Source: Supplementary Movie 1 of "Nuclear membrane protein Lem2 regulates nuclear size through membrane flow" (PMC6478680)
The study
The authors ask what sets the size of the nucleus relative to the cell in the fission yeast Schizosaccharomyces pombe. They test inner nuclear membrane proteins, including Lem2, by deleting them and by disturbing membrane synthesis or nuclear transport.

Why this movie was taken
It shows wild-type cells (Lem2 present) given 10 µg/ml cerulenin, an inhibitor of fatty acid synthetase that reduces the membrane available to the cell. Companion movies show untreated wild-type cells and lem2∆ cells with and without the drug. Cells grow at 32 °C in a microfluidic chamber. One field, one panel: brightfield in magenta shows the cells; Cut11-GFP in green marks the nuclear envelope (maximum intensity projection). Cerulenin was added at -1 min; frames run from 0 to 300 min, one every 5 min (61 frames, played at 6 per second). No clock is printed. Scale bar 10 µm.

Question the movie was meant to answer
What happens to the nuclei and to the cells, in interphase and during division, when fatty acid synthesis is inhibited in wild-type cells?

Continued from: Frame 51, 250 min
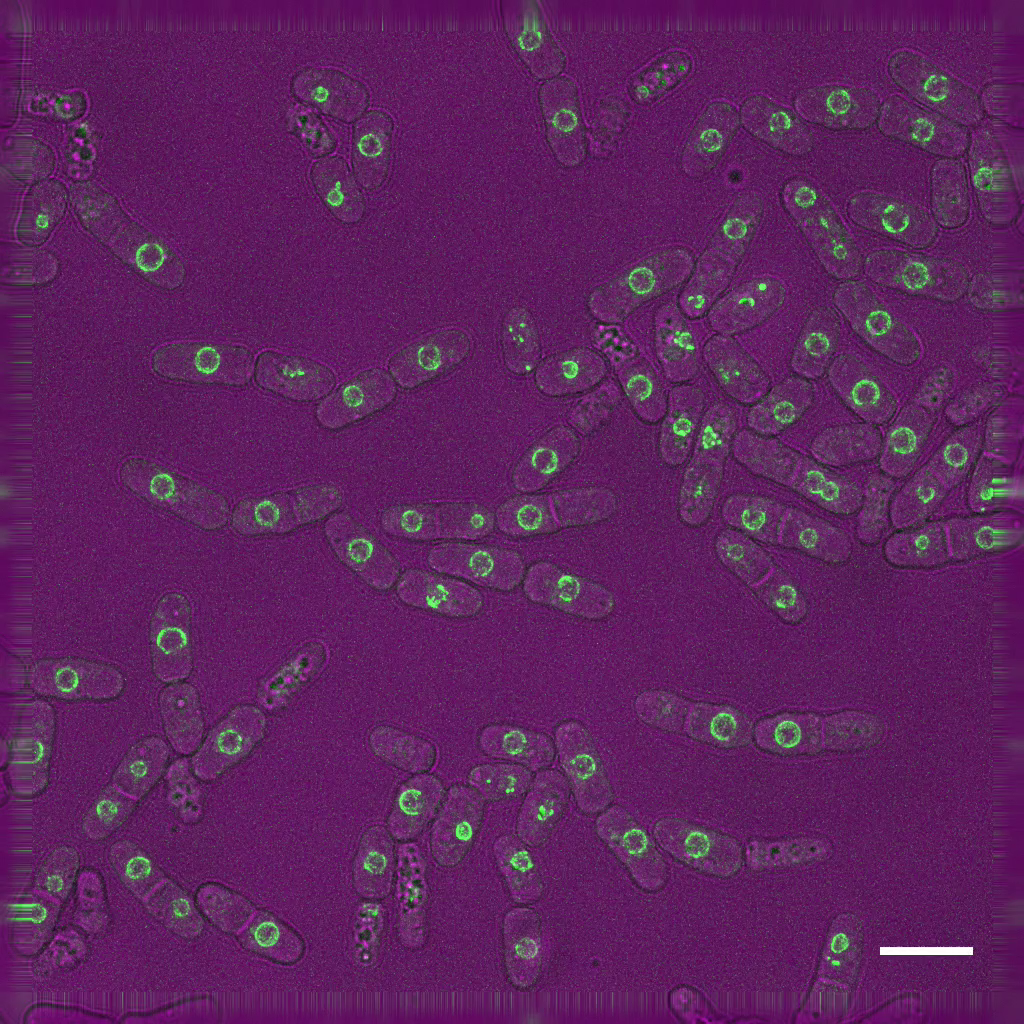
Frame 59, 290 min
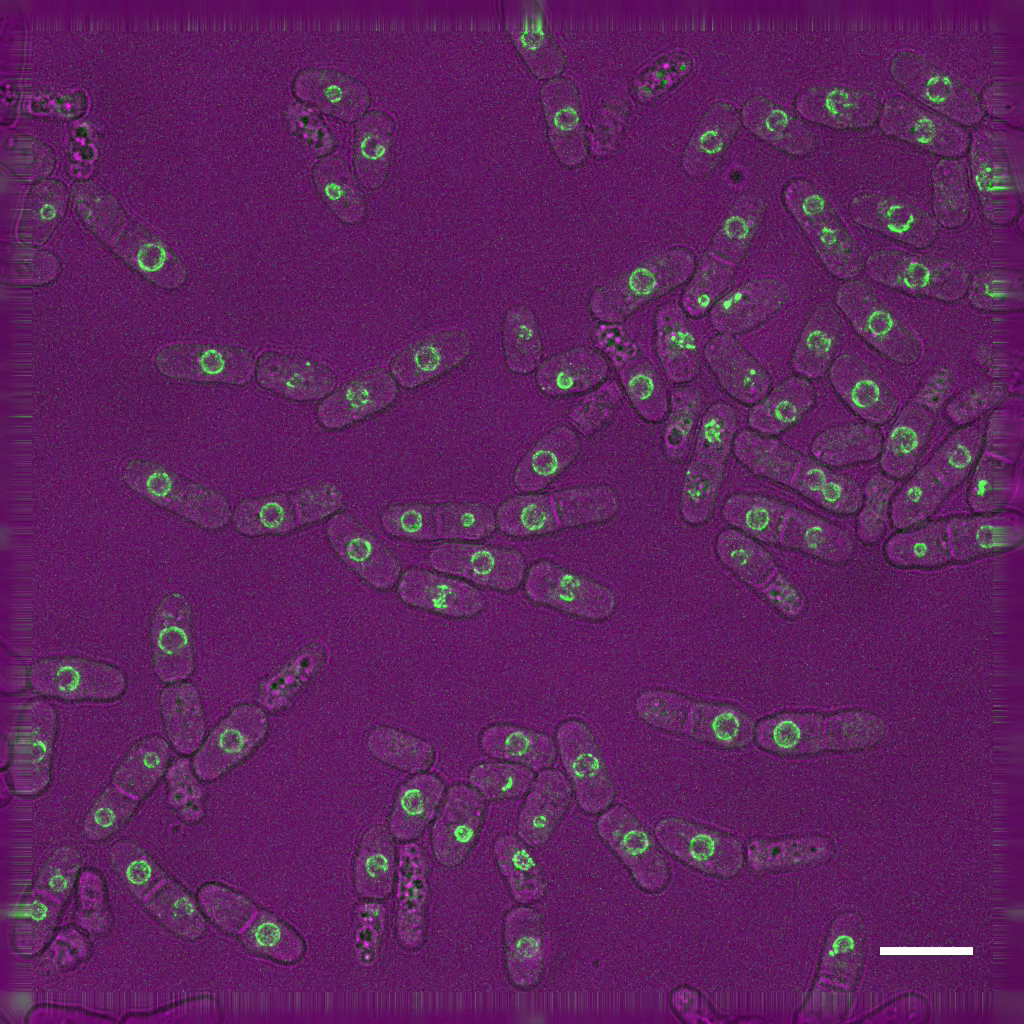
The system is now close to arrest: no new mitosis is evident, and interphase cells have hardly grown but keep round nuclei. The last tethered division partly reversed. Between 250 and about 270 min its beaded Cut11 string shortened and the small nucleus moved back toward the large one, so both now lie close together with no clear septum between them. Presumably no spindle holds them apart, and the tether membrane may have been reabsorbed into the envelopes or ER.

Several septated pairs have also stayed joined over these 40 min. Cleaving a septum needs secreted glucanases, so weak membrane traffic could explain this, though it is not tested here.

Death continues after division. One septated daughter lost its round nuclear ring and collapsed at 275-285 min, while its sister with the smaller nucleus survived; another cell with a compact nucleus collapsed by 290 min. The touching lobes remain unparted, and one ring has become a cluster of Cut11 dots.

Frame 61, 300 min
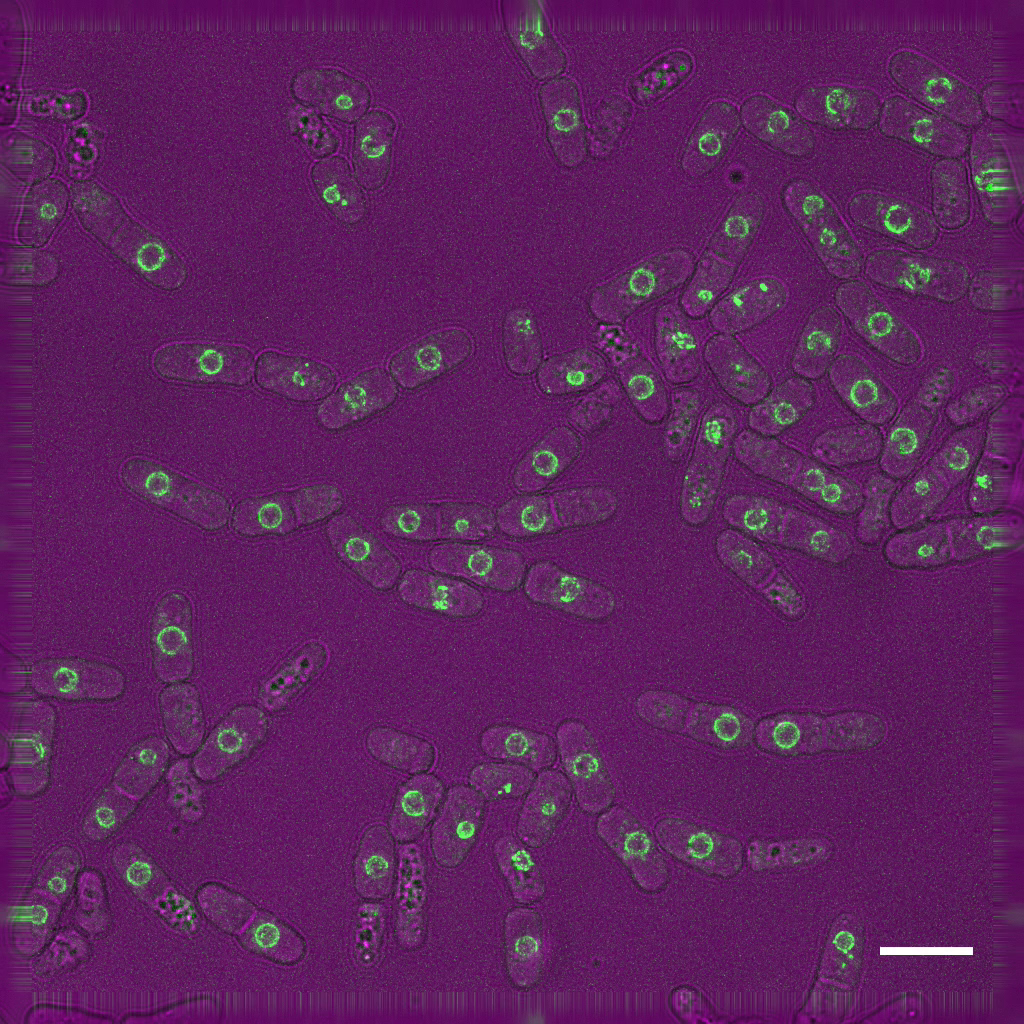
Envelope breakdown and cell death continue while the rest of the population stays nearly arrested. In one still-joined septated pair, the daughter with the fainter, dotted nucleus lost its Cut11 ring and turned granular by 295 min; its sister kept a round nucleus. Lysis on one side of an intact septum again points to a local failure of membrane or wall.

A long interphase cell's patchy round nucleus became angular by 295 min and broken in outline by 300 min. This could be a late mitotic attempt or envelope collapse; no spindle shape has appeared, so the movie ends too soon to tell. Two other nuclei now trail Cut11 dots, which may be shed or drawn-out membrane.

Most unstretched nuclei remain round, and the touching lobes never parted. Over five hours, the clearest failure has been uneven or aborted nuclear division, with cytokinesis often proceeding anyway. Membrane shortage is the likely cause, but this movie alone cannot isolate Lem2's role.

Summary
Fission yeast undergo closed mitosis, so the spindle must extend an intact envelope that needs extra membrane to make two nuclei. At 0 min, cells have smooth Cut11 rings and some are dividing normally. By 40 min, cells have lengthened and early dividers have made similar daughters, probably from existing membrane, but unequal nuclei are appearing. By 80 min, many mitotic nuclei stretch into spindle shapes and round back into one, or leave unequal nuclei and Cut11 strings, while septation continues and creates anucleate compartments. Uneven, tethered divisions are most frequent from about 90 to 140 min. Some small nuclei round up; others collapse into clumps. Total cell area rises by about 44% in the first 100 min, then stops increasing at about 140 min, and mitoses become rare after about 150 min. Lysis accumulates, mostly after abnormal division but also in anucleate compartments and in at least one cell born from a near-equal division, suggesting that the cell surface weakens too. By 300 min, the survivors are nearly arrested; many interphase nuclei remain round, while others have irregular or broken Cut11 outlines.

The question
In interphase, cells first lengthen with round nuclei, then nearly stop growing from about 140 min; late on, some envelopes deteriorate. During division, nuclei fail to separate or split unequally, while cytokinesis often continues, giving anucleate or unequally nucleated compartments, some of which lyse. The 80 min frame shows stretched nuclei and anucleate compartments, 175 min shows unequal daughters, lysis and stalled growth, and 250-300 min show near-arrest. The companion movies help with cause. Untreated wild-type cells keep growing, and nuclei under 2.1 µm across stay at roughly 3-11% of those detected, against about 30% here from 125 min, so the drug explains the unequal division. In lem2∆ cells given the drug the larger nuclei also shrink (90th percentile 3.0 to 2.3 µm), whereas here it barely changes (3.2 to 3.0 µm), suggesting that Lem2 helps interphase nuclei keep their size but does not spare mitosis. The mechanism remains only partly answered: membrane, spindle and DNA are unlabelled, and nuclear-to-cell volume ratio is not measured here.

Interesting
First, two neighbouring cells septated off anucleate halves by 80 min, yet each retained nucleus stays about 3.1-3.2 µm across to 300 min. In other fission yeast work, nuclei in cells with a very high nuclear-to-cell ratio stopped growing but did not shrink (PMC6899009), so an excess ratio may be corrected only by cell growth, which is stalled here. I am fairly confident in the observation, less in the explanation. Test: measure volumes after cerulenin washout and in mitotic mutants that make similar compartments.

Second, at least three anucleate compartments that separated from their nucleated sisters by about 110 min stay intact to 300 min, while many nucleated cells lyse. Continued growth or cell-cycle activity might promote lysis. Confidence is low because other anucleate compartments lysed. Test: compare survival by compartment type, with osmotic support or blocked growth.

Third, several round nuclei show gaps or crescents of Cut11 by 250-300 min. Nuclear pores may cluster in lipid-poor envelopes. Total Cut11 signal in tracked nuclei rose early and did not fall greatly afterwards, so bleaching is an unlikely cause, though projection could contribute; confidence is moderate. Test: image another nucleoporin with an ER marker, and use electron microscopy.

